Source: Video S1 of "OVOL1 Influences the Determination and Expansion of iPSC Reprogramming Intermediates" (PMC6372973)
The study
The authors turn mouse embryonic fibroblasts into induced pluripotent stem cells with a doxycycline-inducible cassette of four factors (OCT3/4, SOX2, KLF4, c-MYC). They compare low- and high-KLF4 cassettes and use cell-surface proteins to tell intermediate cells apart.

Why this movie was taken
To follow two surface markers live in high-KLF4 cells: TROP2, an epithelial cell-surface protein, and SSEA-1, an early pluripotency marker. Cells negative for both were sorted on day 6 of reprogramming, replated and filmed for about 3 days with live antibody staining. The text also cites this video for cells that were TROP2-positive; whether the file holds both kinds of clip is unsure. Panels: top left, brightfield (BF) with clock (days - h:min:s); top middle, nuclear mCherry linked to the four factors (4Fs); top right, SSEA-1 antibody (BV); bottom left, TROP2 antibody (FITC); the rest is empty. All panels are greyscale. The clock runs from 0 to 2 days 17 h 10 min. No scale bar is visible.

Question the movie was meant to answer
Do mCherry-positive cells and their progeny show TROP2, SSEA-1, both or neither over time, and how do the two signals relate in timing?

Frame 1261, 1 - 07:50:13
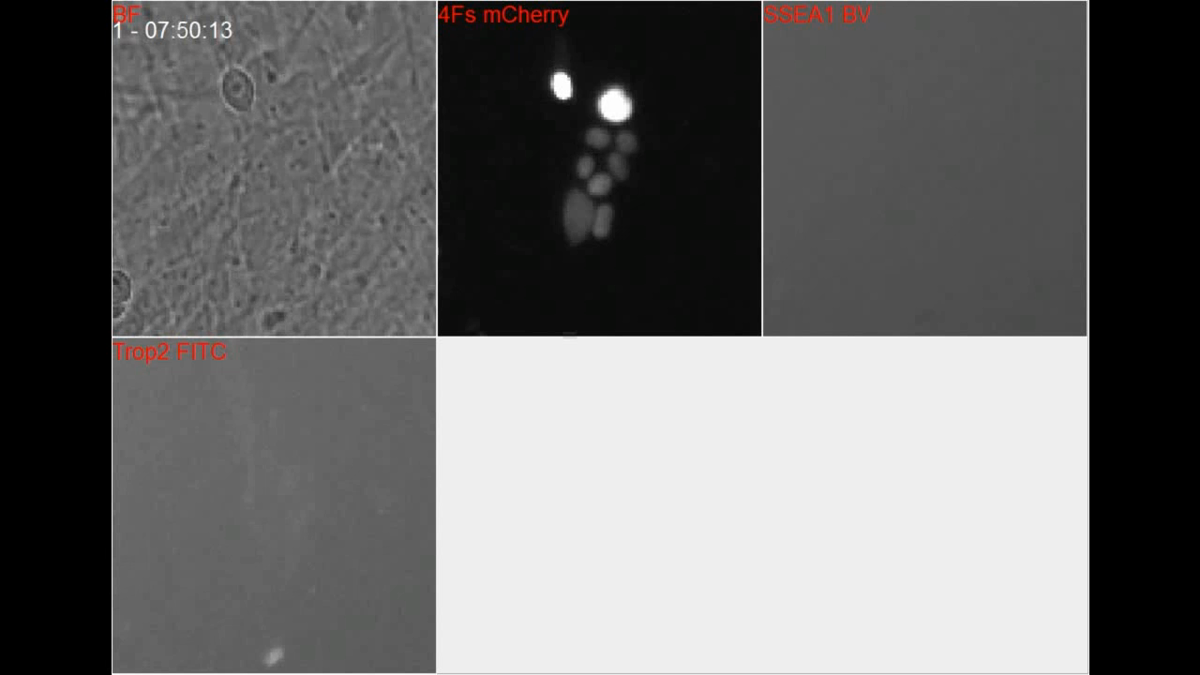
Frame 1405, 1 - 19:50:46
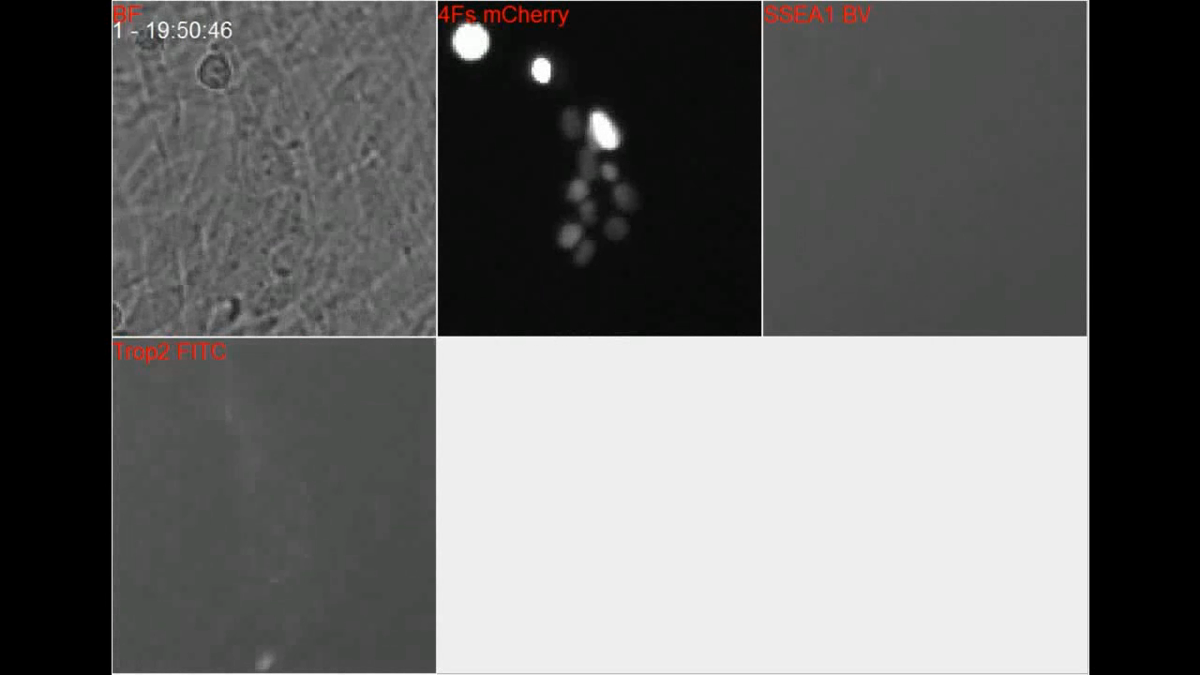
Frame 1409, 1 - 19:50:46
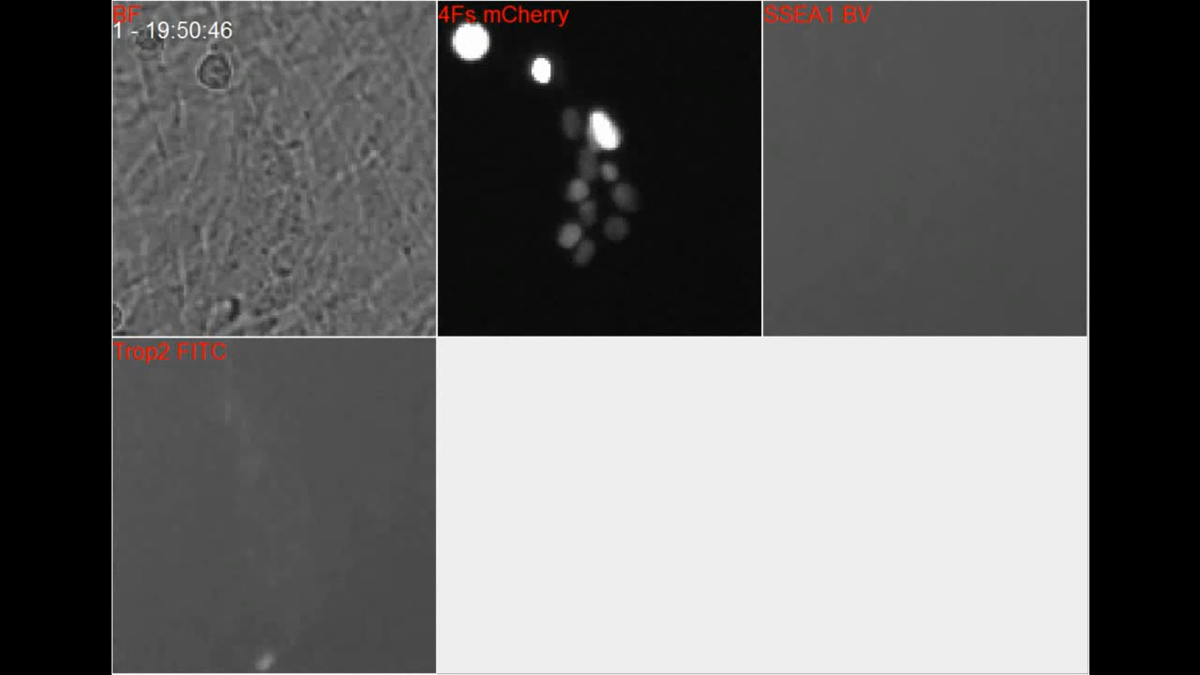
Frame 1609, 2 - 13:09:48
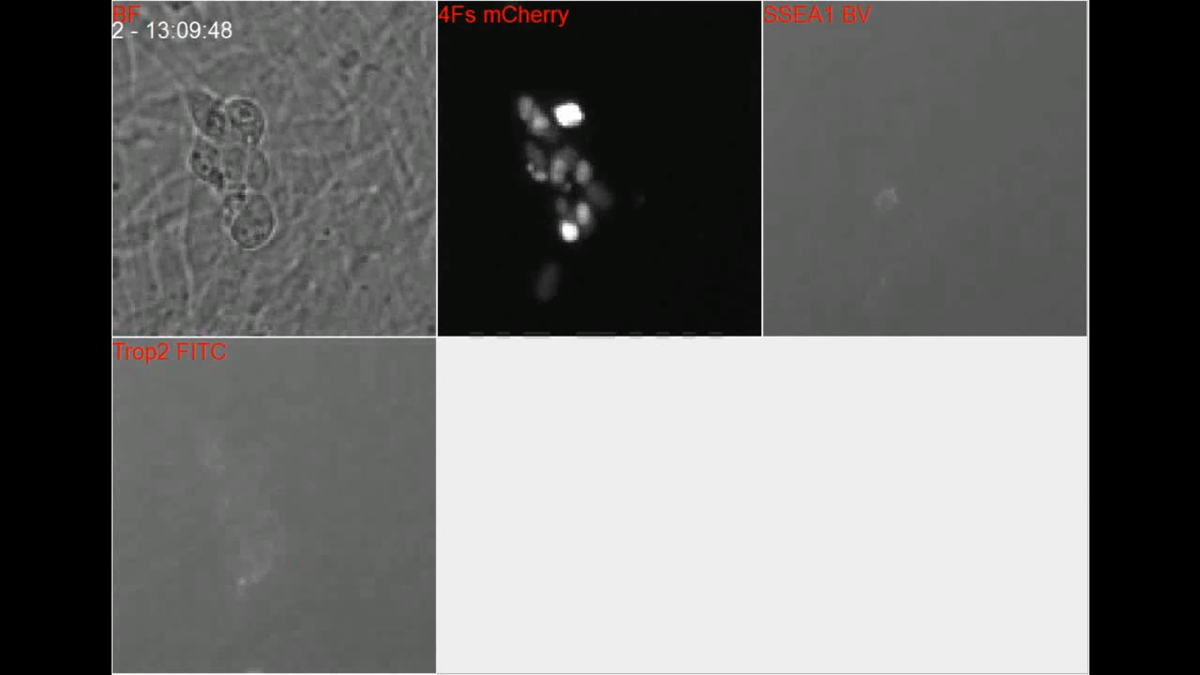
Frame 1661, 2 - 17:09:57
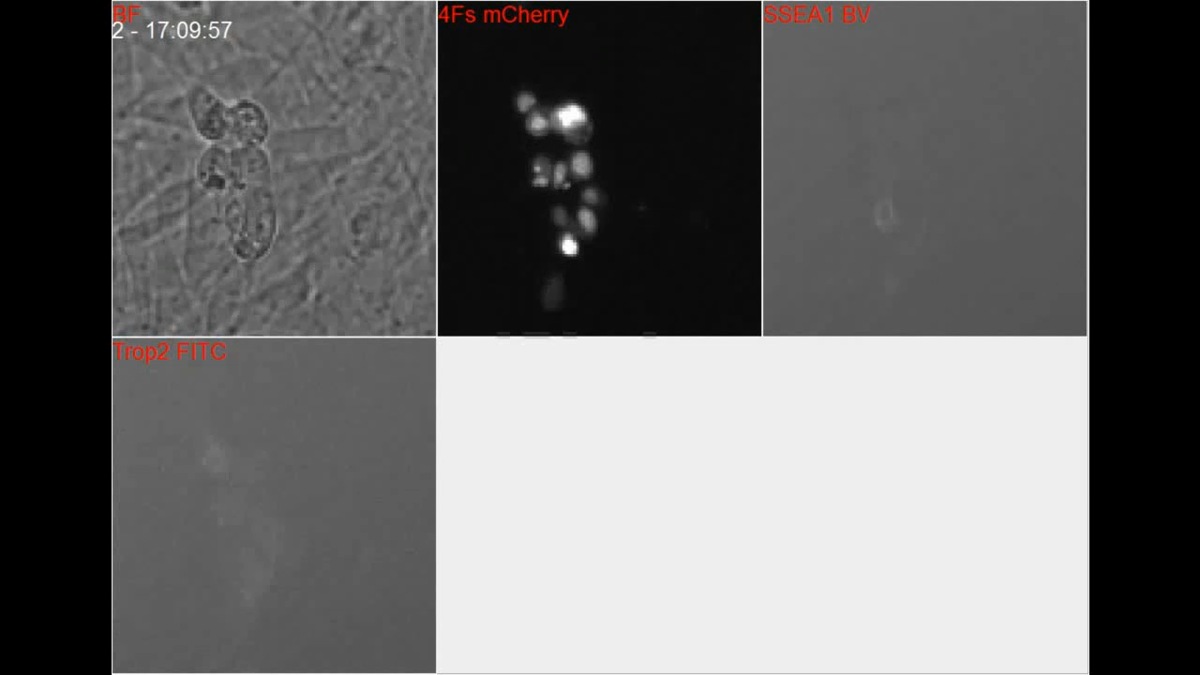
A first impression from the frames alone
One TROP2-poor relative stays spread and outside while the TROP2-visible cells compact. Seen: between about 46 and 54 h the loosely spread family contracts into a raised cluster. At 50 h and 53.6 h surface TROP2 covers the contracting cells and is strongest near the lower end. One elongated, dim mCherry nucleus just beyond that end shows little or no TROP2, stays separate and remains outside to 65 h. The notes mention a cell left outside but do not connect it with its TROP2 state. Established: epithelial cells cohere and tend to sort away from mesenchymal-like cells. Inference: compaction may sort the clone by epithelial state, so the excluded cell may have lost, or never stabilised, the TROP2 state its family was sorted for. A flat cell gives less antibody signal per area than a raised one, so geometry is the main alternative. The cell's descent from the family was not traced without gaps.

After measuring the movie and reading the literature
One flat sister stays behind a balling-up clone
As one clone of reprogramming cells pulled together into a raised ball, one cell (1 of roughly 8 to 13 nuclei detected) stayed flat outside it with a faint surface TROP2 signal, but another cell with an equally faint signal was drawn in, and the movie cannot separate a real marker difference from the cell simply being flat.

In the second clip a family of reprogramming cells, sorted as TROP2-positive, lies flat among feeder cells and then draws together into a raised cluster. One cell is left outside. The first reader suggested that the clone sorts itself by epithelial state and leaves out a cell that lost TROP2.

The test that would decide this, TROP2 normalised to a membrane dye with E-cadherin staining over many clones, cannot be done on this file. What follows concerns one cell in one clone; the first clip shows no excluded cell.

The scene is real. Brightfield texture over the family rises from 6.7 to 11.9 while the outside cell stays at feeder level. It is a true relative: a nucleus in the family divides at frames 1330-1336, the upper daughter joins the cluster and the lower one drops out at about 46-48 h. It is also TROP2-low, in 9 of 10 time windows. At frames 1464-1480 none of 32 nucleus measurements was lower.

Part of the evidence favours the first reader. The cell already ranked low while the family was flat, with 10 of 60 and 18 of 77 relatives lower, and 1 of 33 as it left. My first draft said otherwise and was wrong. The exception is the window just after fresh antibody, when it exceeded its sister (4.6 against 2.8) and 34 of 49 measurements were lower.

Part goes against that reading. A neighbour with TROP2 as low or lower in 4 of 5 windows up to frame 1463 stayed with the cluster. A tapered TROP2 strand links the outsider to the cluster from frame 1526. And the large gap opens only as the others become raised, which itself increases signal per area.

Geometry cannot be everything: the total family signal rises 2.3-fold and falls back, so antibody uptake, access or new TROP2 must add to it, and the outsider does not share the gain. Imperfect registration of one object makes the rank less extreme when discs are shifted, though not at frames 1464-1480.

I therefore give geometry and attachment about 45%, a real divergence between sisters 25%, and sorting by epithelial state 15%. The paper uses the video for marker order; Figures 1, 2 and S2 do not show this event. Diverging sisters (PMC8025021) and cadherin-based sorting (PMC3925315) are known, so what remains is a single, modest example.

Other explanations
1. Real divergence between sisters: the excluded daughter carries or gains less surface TROP2, as cause or consequence of staying spread. For: low in 3 of 4 windows before the family is raised, sister higher in those three, no share in the 2.3-fold total rise. Against: the fresh-antibody window (4.6 against 2.9 in the sister); early values lie within background range; thickness and access are confounded. About 25%.
2. Sorting by epithelial or TROP2 state (the first reader's inference). For: low before and during exclusion, and known cadherin-based sorting (PMC3925315). Against: N1, as low or lower, was included; a strand persists; no E-cadherin signal; one cell. About 15%.
3. Antibody access under feeders, or misregistration. For: one dead cell offset by 8 px, and the shifted rank is less extreme. Against: 0/32 at 1464-1480 for three of four shifts tested and 4/32 for the other. About 10%.
4. An unrelated cell that wandered in. Against: followed from a division inside the family. Under 5%.

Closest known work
PMC8025021 (opened in passages), nearest for diverging sisters: asymmetric fibroblast division in induced-neuron reprogramming, one daughter staying a fibroblast, also detected with OSKM; marks are EdU, Ascl1 or Oct4, not TROP2 or position, and it concerns the first day.
PMC3925315 (opened in passages), nearest for sorting: E-cadherin-null ES cells go to the outside of embryoid bodies; genetic loss in mixed aggregates.
PMC11696905 (opened in passages): Trop2 depletion in MCF7 spheroids gives the opposite of the greater spreading and cohesiveness seen after EpCAM depletion, and at single-cell level less spreading; this does not match a TROP2-low cell that stays spread.
PMC6372973 (source, opened): same cells and marker, marker order only.
PMC5647349 (opened in passages): colony detection by brightfield time-lapse; nothing on single cells left out in the passages read.
Left as new: only this single example with a TROP2 readout.

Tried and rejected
My first draft claimed the cell was not TROP2-poor beforehand; the rank test refuted this for 3 of 4 windows and the claim was withdrawn. Automatic lineage linking jumped between neighbours and was replaced by a hand-seeded track. Channel shift by cross-correlation hit the search limit; dead-cell centroids and shifted discs were used instead. Conserved-total test for pure geometry failed (2.3-fold rise). Low TROP2 as a sufficient predictor of exclusion: rejected by N1 (1 of 3 relatives followed). Dim mCherry as a special feature: rejected, N3 is as dim.

